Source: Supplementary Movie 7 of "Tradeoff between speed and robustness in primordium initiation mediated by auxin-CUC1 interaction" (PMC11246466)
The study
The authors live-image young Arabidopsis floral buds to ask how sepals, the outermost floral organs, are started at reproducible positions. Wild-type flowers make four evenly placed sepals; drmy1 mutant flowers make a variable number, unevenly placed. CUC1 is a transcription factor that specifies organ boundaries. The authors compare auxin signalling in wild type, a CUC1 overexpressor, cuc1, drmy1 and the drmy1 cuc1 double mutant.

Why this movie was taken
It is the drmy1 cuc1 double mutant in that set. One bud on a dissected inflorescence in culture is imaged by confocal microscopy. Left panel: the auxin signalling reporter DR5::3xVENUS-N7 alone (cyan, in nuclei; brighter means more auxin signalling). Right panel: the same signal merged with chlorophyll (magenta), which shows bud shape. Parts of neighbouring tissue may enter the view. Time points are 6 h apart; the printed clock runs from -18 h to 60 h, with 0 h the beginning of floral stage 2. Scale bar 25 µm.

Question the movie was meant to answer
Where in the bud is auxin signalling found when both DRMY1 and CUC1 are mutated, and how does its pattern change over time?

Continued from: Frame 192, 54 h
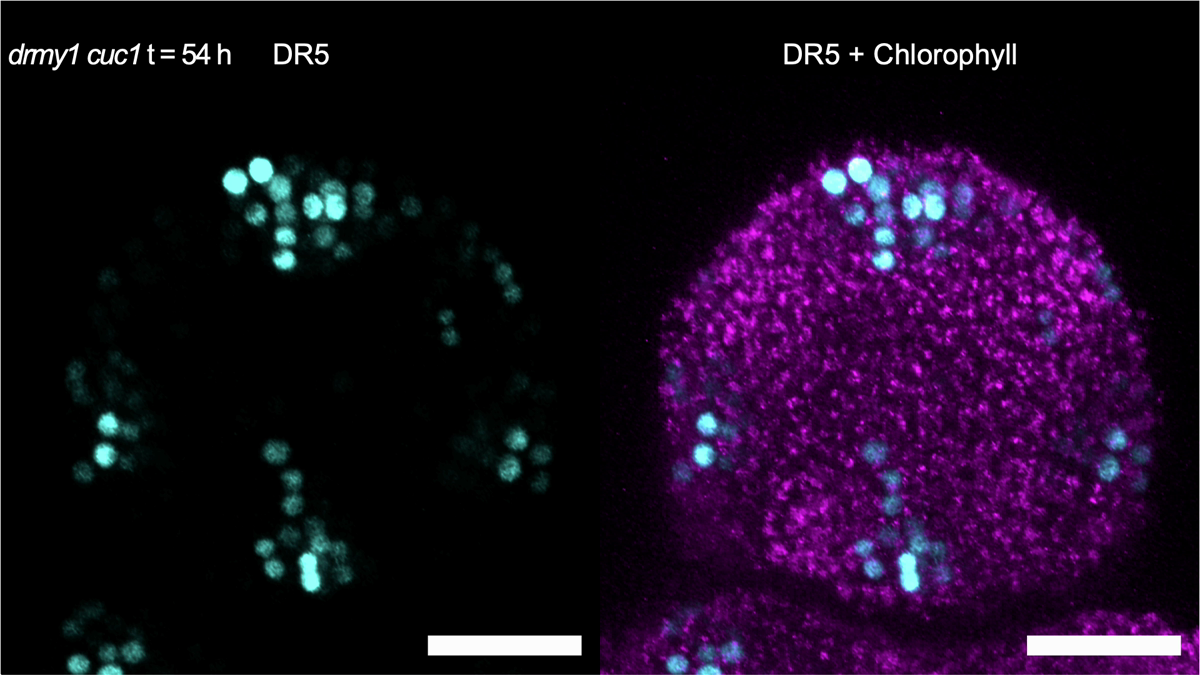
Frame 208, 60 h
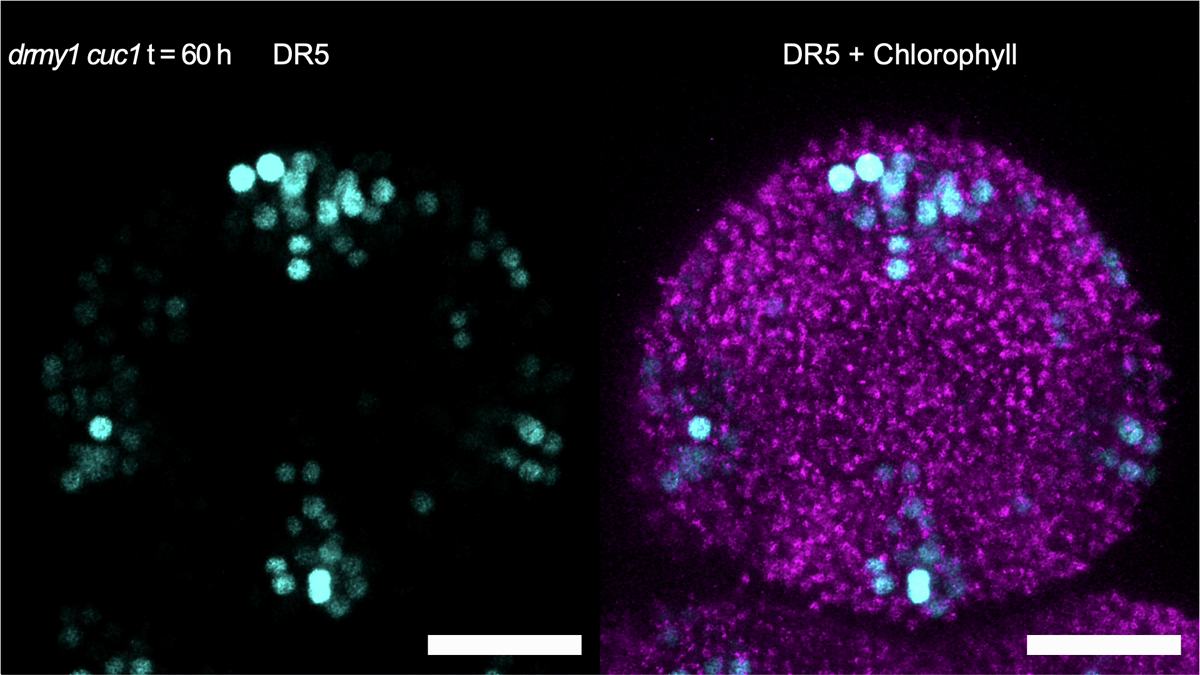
The double-mutant bud ends the movie with four auxin response regions intact: outer, inner and two lateral, the laterals sitting somewhat nearer the inner side. As the bud widens from about 80 to 86 µm, the outer marginal nuclei and the inner pair stay very bright, suggesting sustained auxin input.

In one lateral pair, a sharp nucleus becomes a wider, dim haze while its partner stays bright. That cell is probably in mitosis, with VENUS spreading through the cytoplasm after nuclear envelope breakdown, so this need not mean lost auxin response. The cell of the fading row that lies nearest the bud centre seems to have divided, leaving two small, dimmer nuclei.

Weak responders increase along the flank between this hazy lateral site and the outer group, and one appears between the other lateral site and the inner group, so focusing remains incomplete. Even so, this bud's four-part pattern fits the idea that CUC1 contributes to the drmy1 irregularity, though one bud without clear sepal bulges cannot establish it.

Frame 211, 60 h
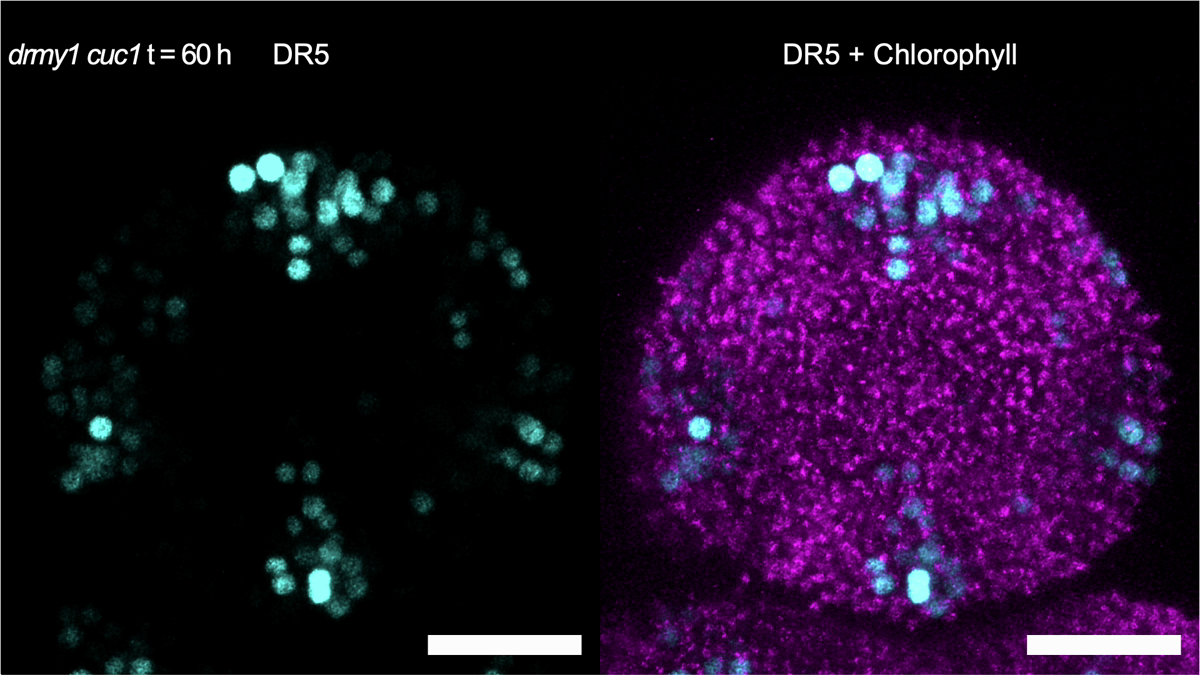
The double-mutant bud has had no further time to develop. The clock still reads 60 h and every responding nucleus is unchanged, so this is the last time point held on screen, and the steady pattern is not evidence that the four auxin response regions have stabilised. The hazy lateral cell also stays unresolved: a later time point showing two daughter nuclei would have supported mitosis, whereas one fading nucleus would have pointed to lost response or a cell lying out of focus.

Across the movie, diffuse auxin response on two opposite flanks gave way to four regions that arose at different times and remain unequal, with weak responders still scattered between some of them. Focusing therefore proceeds without DRMY1 and CUC1, probably through PIN transport, but it is neither synchronous nor complete. Whether each region would produce a sepal lies beyond what this movie shows.

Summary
In young floral buds, PIN transporters concentrate auxin at flank sites where sepals start, and CUC1 helps define boundaries between organs. DR5 reports the response to auxin, with a delay from VENUS synthesis and loss.

In this *drmy1 cuc1* bud, the response was patchy at -18 h, as it also is in wild-type stage 1 buds (PMC12092670), and lay in two broad, opposite lateral zones by 0 h. Around 12 h these condensed into small, bright groups while surrounding cells faded, probably through PIN-directed flow. A single cell just inside the outer margin responded by 18 h, and its group reached four nuclei by 30 h and about nine by 42 h, through recruitment and apparent divisions. On the inner side, two central cells responded by 24 h, the first weak cells nearer the crease by 30 h, and a very bright pair was present there by 54 h. The early group of three, on the inner side, faded, so it did not become a lasting maximum. At 60 h the enlarged, rounded bud held four unequal regions, with weak responders between some of them. No sepal bulges were clear.

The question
The movie answers clearly for this bud and partly for the genotype. Auxin signalling begins diffusely and becomes restricted to four roughly cross-shaped regions: outer, inner and two lateral. The 0 h frame shows the two broad zones, 30 h shows compact lateral and outer groups with the inner response still near the centre, 42 h shows four regions, and 60 h shows four with a bright inner pair. Focusing is incomplete, since scattered weak responders remain at 60 h. In the companion *drmy1* bud at 60 h, response exceeds a tenth of its peak around about three quarters of the flank; here it does so around about 40%, and in wild type under 30%. The pattern is thus closer to wild type than to *drmy1*, consistent with CUC1 contributing to *drmy1* irregularity, but one bud per genotype, without sepal outcomes, cannot establish this.

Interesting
1. The lateral sites focus first (about 12 h), then the outer (18 to 30 h), then the inner (30 to 54 h). This order is probably the normal programme surviving in the double mutant: the companion wild-type bud also goes lateral, outer, inner, and wild-type auxin perception moves from two lateral sites to the outer and inner ones (PMC12092670). What looks late here is lateral focusing, already compact in the wild-type bud at -12 h. Imaging PIN1 with a direct auxin sensor in several buds of each genotype would test whether that delay is real.

2. The inner response shifts from central cells toward the crease, by new cells responding there while the central row fades, rather than by the row moving. Auxin may be redirected outward while the row dilutes old VENUS by dividing, or the central cells may be chance DR5 expression, which is common in floral meristems (PMC12092670). I am confident of the shift, but less so of the lineages. Membrane-marked lineage tracking and a short-lived reporter would separate inheritance from new signalling.

3. The bud still forms a distinct crease against neighbouring tissue without CUC1, visible from 12 h, as does the companion *cuc1* bud. Related factors, probably CUC2 or CUC3, may suffice there; CUC1 and CUC2 are redundant in seedlings (PMC4012194). I am sure of the crease, but its basis is a guess; imaging CUC2 and CUC3 reporters and removing each gene as well would test it.

